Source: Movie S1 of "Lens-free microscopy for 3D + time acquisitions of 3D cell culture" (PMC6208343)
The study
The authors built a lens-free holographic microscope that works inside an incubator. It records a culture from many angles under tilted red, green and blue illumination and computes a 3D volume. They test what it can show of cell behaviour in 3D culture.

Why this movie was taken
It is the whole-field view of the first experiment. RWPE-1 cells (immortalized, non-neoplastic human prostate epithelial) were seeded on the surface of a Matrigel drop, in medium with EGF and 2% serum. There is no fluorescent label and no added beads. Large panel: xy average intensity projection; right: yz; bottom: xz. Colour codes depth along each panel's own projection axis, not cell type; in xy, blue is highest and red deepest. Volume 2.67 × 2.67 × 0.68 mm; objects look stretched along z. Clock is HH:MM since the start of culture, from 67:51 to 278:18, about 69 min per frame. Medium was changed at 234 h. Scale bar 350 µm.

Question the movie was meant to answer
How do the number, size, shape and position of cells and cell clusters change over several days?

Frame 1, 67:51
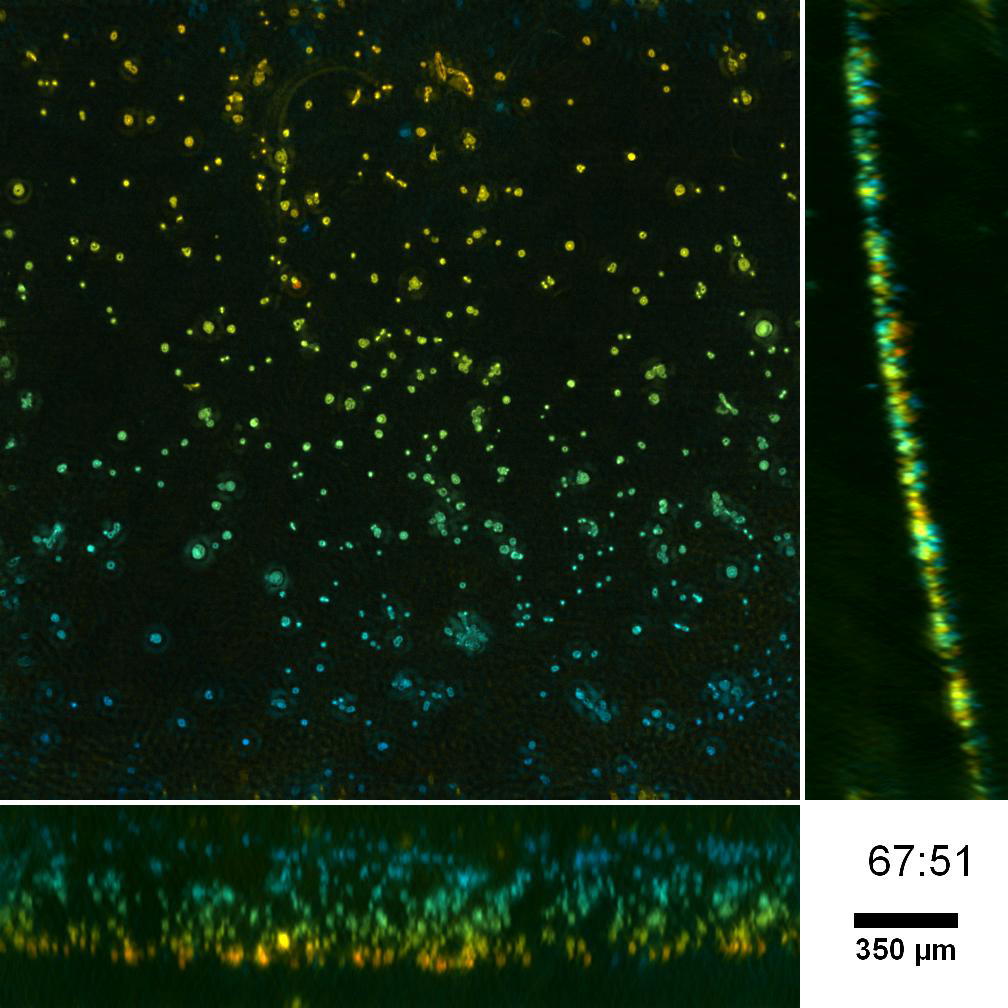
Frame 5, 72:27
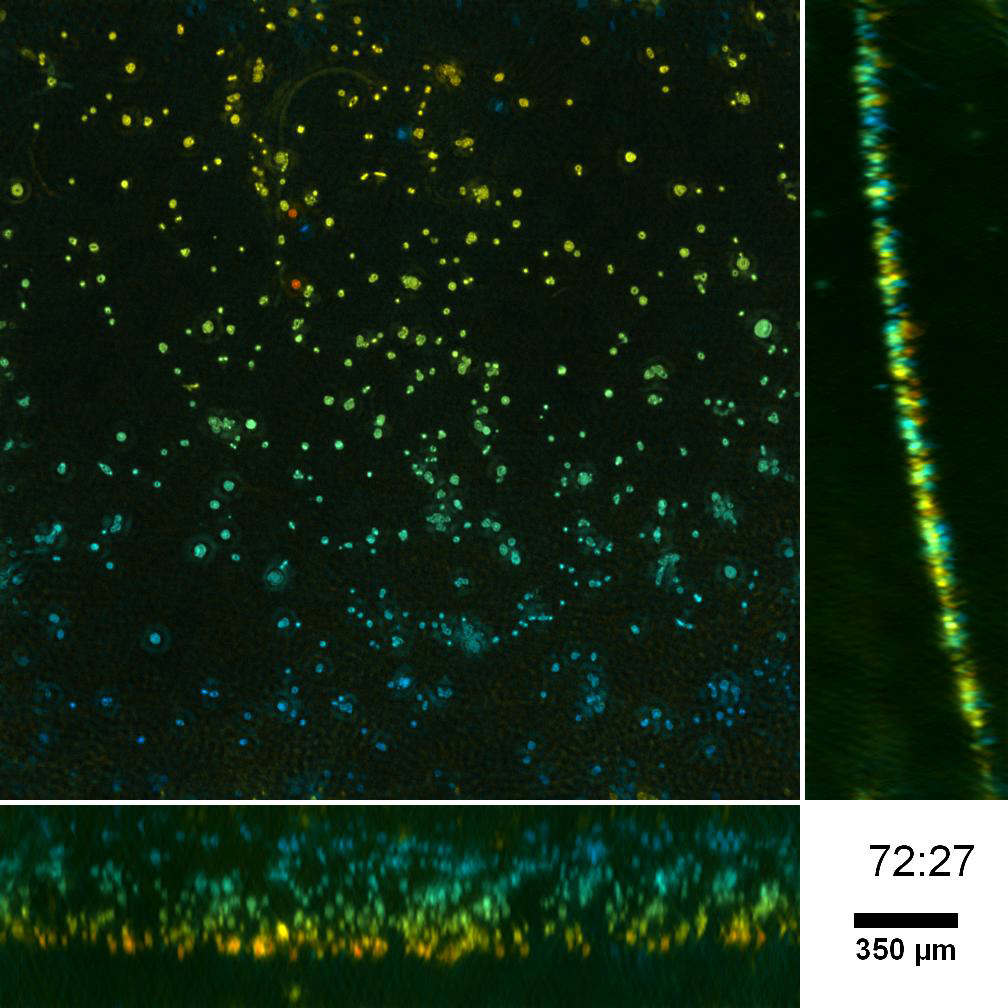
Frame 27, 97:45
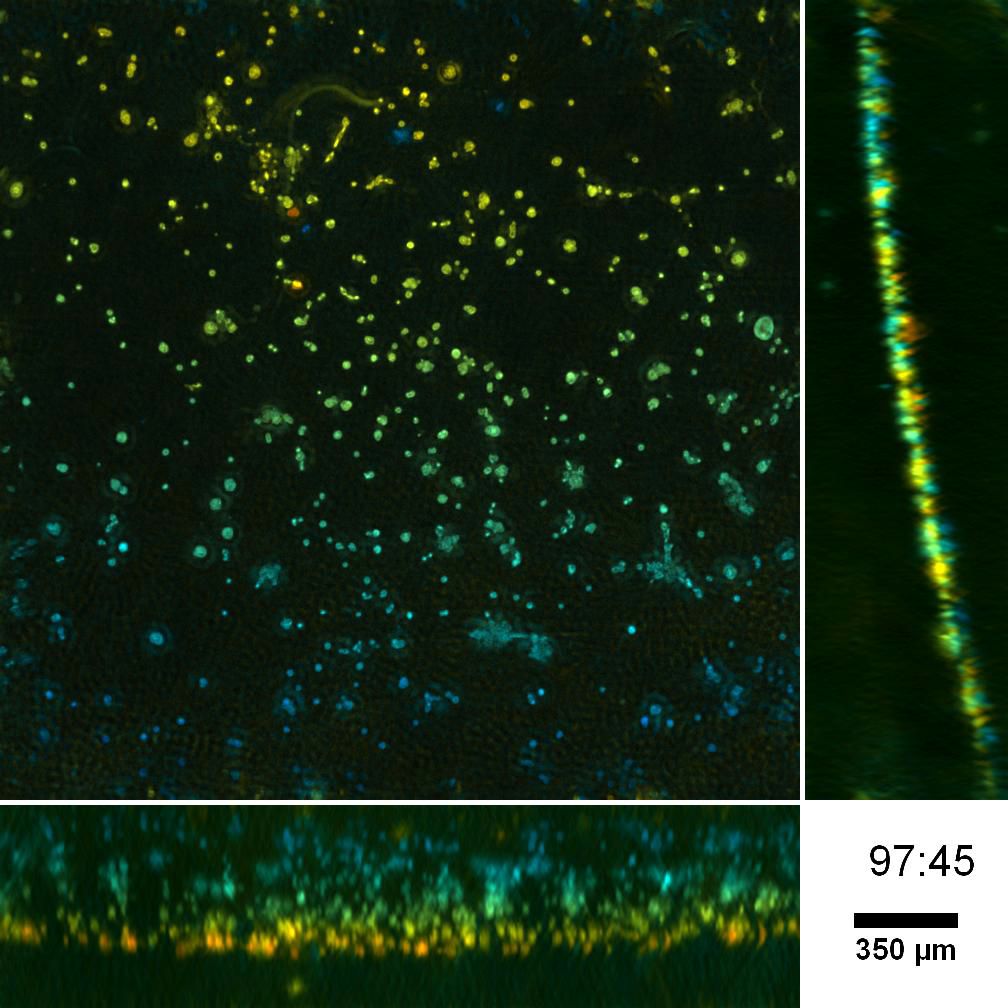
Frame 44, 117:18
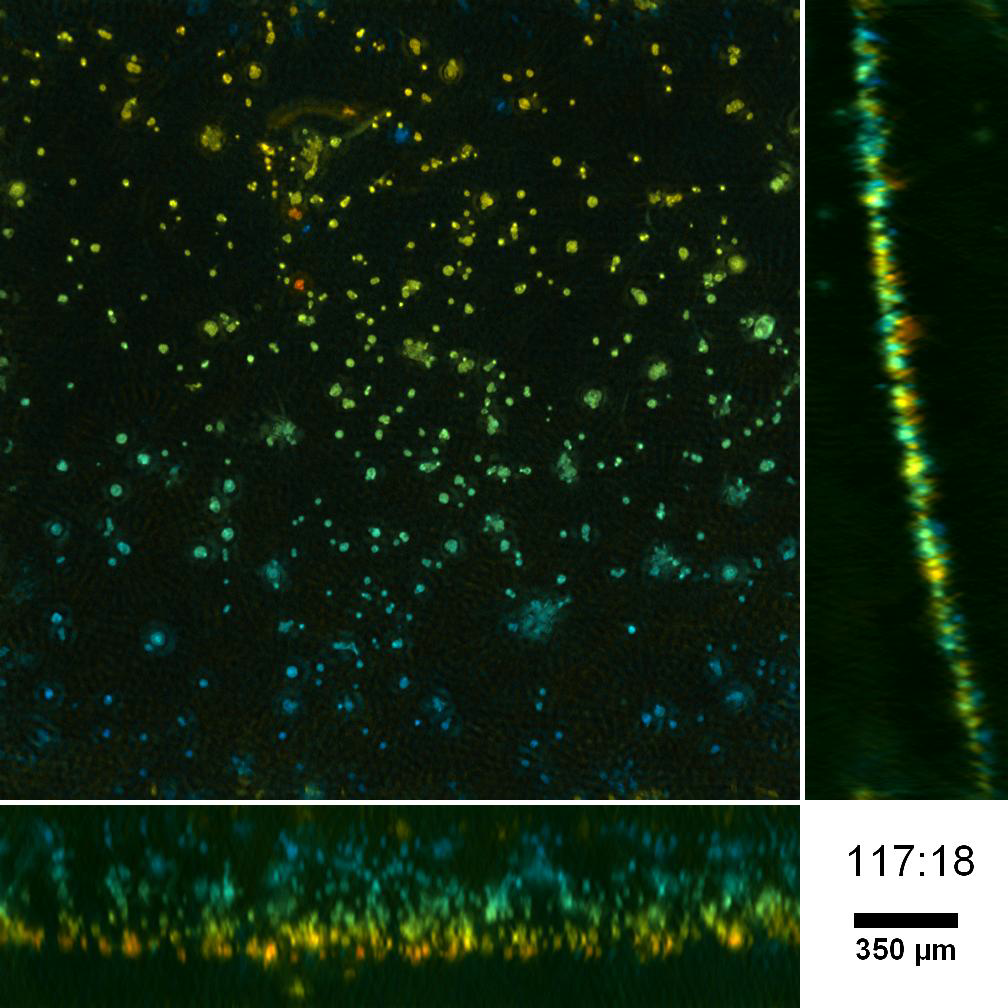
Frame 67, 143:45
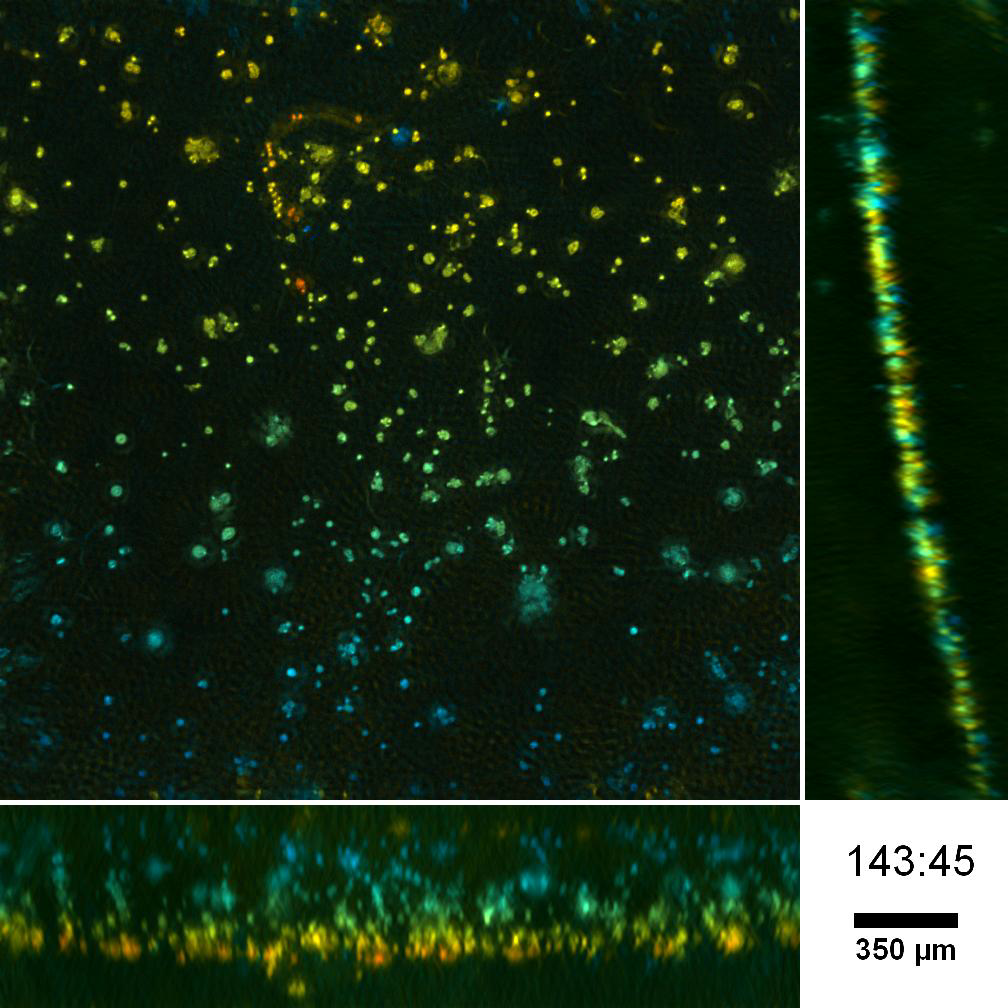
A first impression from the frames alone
A diagonal cell cord may pull a gel fold that cells then fill as a right-angled track. Seen: a smooth double arc flattens beside a gathering group from about 98-117 h. Its outer band is then coded deeper, and deep bodies fill an L along it by about 170 h. The ragged group lies as a shallower diagonal across the opening of the L, so cord and L together outline a triangle at two depths. Inference: the cord could be a contractile chord that buckles the gel, with the crease then guiding other cells. That would be a feedback in which cells make a topography that later confines cells. Passive collapse of a bubble mark or gel wrinkle is a serious alternative.

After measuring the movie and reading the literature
A gel crease moves, splits and collects cells
At one site in a prostate-cell culture, a crease already present in the gel shifts abruptly and splits while a cell clump gathers on it, and over the next days other cells line up along an L-shaped lower level about 0.1 mm below the surface; whether the clump pulled it open is untested.

First, the limits. This is one crease in one culture; movie S5 is the same site reconstructed again, and the second experiment's crease system (S6) neither splits nor gains an L in the frames viewed (0 of 1). Cause cannot be tested: there is no cut, inhibitor, cell-free gel or bead in this culture.

What is seen differs from the first reading. The double arc and a faint vertical line are in the gel at frame 1, so no cord seen here made the fold. The arc's inner lip creeps inward at about 1.3 µm/h, then moves 70 µm in 4.6 h (frames 25-29) as the aggregate sitting on it starts to move and grow. Four sheet cells compared outside the lip stay within 1 px, while one on the lip moves 11 px, and there is no broad convergence of cells. At frames 38-40 the shallow lip leaves the outer band and joins the aggregate. The 'diagonal cord' is therefore partly the old lip with cells on it. Other cells then line the lower band and the old vertical mark, about 70-100 µm below the sheet.

Two colour effects mislead. The whole sheet sinks about 140 µm and the gel thins, so most 'deepening' is global. The final cyan is wrap-around: deep signal leaves the bottom of S1's volume and reappears at its top, whereas S5's taller volume keeps it deep.

Cell pulling on a loose lip fits best (about 55%), but several measurements count against it. The lip moved before the aggregate did. The aggregate's largest step came with almost no lip motion, and step-by-step correlation is weak and peaks at zero lag (r=0.38-0.45). S6 creases drift slowly for about 119 h without an L, so passive relaxation explains the slow phase and perhaps everything (about 35%). I also withdraw a test I had used: at the medium change the vertical arm lost 69% of its brightness, but 10% of random regions lost as much, and the apparent gain in the deep corner depends on threshold. An open gap is thus inferred, not shown.

The paper shows arc and L in Figs 2 and 3h,i without comment. Fibroblasts that wrinkle a matrix and then follow the grooves are known (PMC9915997). What remains is a possible single epithelial example on a pre-existing crease. Cutting the lip, contractility block, beads, and cell-free creased gels would decide.

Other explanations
1) Passive relaxation or collapse of a crease or bubble mark, with cells carried along: about 35%. For: slow lip motion precedes the aggregate; S6 creases drift 51-78 px over about 119 h at the rows measured without any L; the gel thins. Against: abrupt burst overlapping aggregate motion; the lip ends up joined to the aggregate. The S6 drift has no firm bead reference (87 beads fell to 13), and its first 9-10 h at one row reach about 5 µm/h. A mixture of 1 and the best reading is likely for the slow phase.
2) Cells digest a new tunnel: about 5%. Against: they follow a mark present from frame 1.
3) The inner line is a foreign fibre or mucus strand, not gel: about 5% as the whole explanation; label-free images cannot exclude it.
4) Display artefact only: rejected for structure (S1 and S5 agree in xy, xz and yz), accepted for the cyan recoding and part of the deepening.
How the L fills (sedimentation, crawling, division) is untested; individual cells were not followed into it.

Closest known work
PMC9915997 (opened, selected passages), the nearest: stromal fibroblasts contract and wrinkle a membrane/collagen interface, form grooves between distant cells, and migrate along the wrinkles, i.e. the same feedback the first reader proposes. Different: fibroblasts, collagen, folds made de novo, many cases; here RWPE-1 epithelial cells on Matrigel, one crease that predates the record, and cause untested. What is left as new is only a possible single example of a pre-existing crease splitting as an epithelial aggregate gathers on its lip, followed by cells lining the lower level. PMC9110550 (opened, selected passages): tumour cells pull or push walls of pre-made collagen tracks; differs in laser-cut, cell-sized tracks. PMC6208343 (source, opened): same culture, aggregate traction reported elsewhere in the field, not this site. PMC12998415 and PMC6478854 (abstracts only): engineered clefts guiding invasion; collagen deformation attracting macrophages.

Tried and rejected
WITHDRAWN: my earlier claim that cells slid from the vertical arm into the deep corner at the medium change. The corner's pixel gain (1016 to 1252, then 1406, at threshold 60; largest of 104 frame-to-frame changes) reverses at higher thresholds (540 to 511 at 90, hue<130; 282 to 77 at 120). Integrated brightness fell 255 to 75 in the vertical arm and 137 to 113 in the top arm, but rose only 161 to 169, then 182, in the corner. Most of the arm's signal simply vanished. Nor is that loss special: its ratio is 0.31, and 10% of 1270 random S5 boxes (overlapping, so not independent) lost as much; S1 gave the same answer, with 20 to 10 spots versus 517 to 357 elsewhere. So the medium change is no evidence for an open gap.
ALSO REJECTED: long-range gel traction around the aggregate; cyan as upward motion; a lip-before-aggregate or aggregate-before-lip order (unresolved). S6 beads as a firm drift reference. Searches for cell-driven tearing or wrinkling of Matrigel gave no closer match.

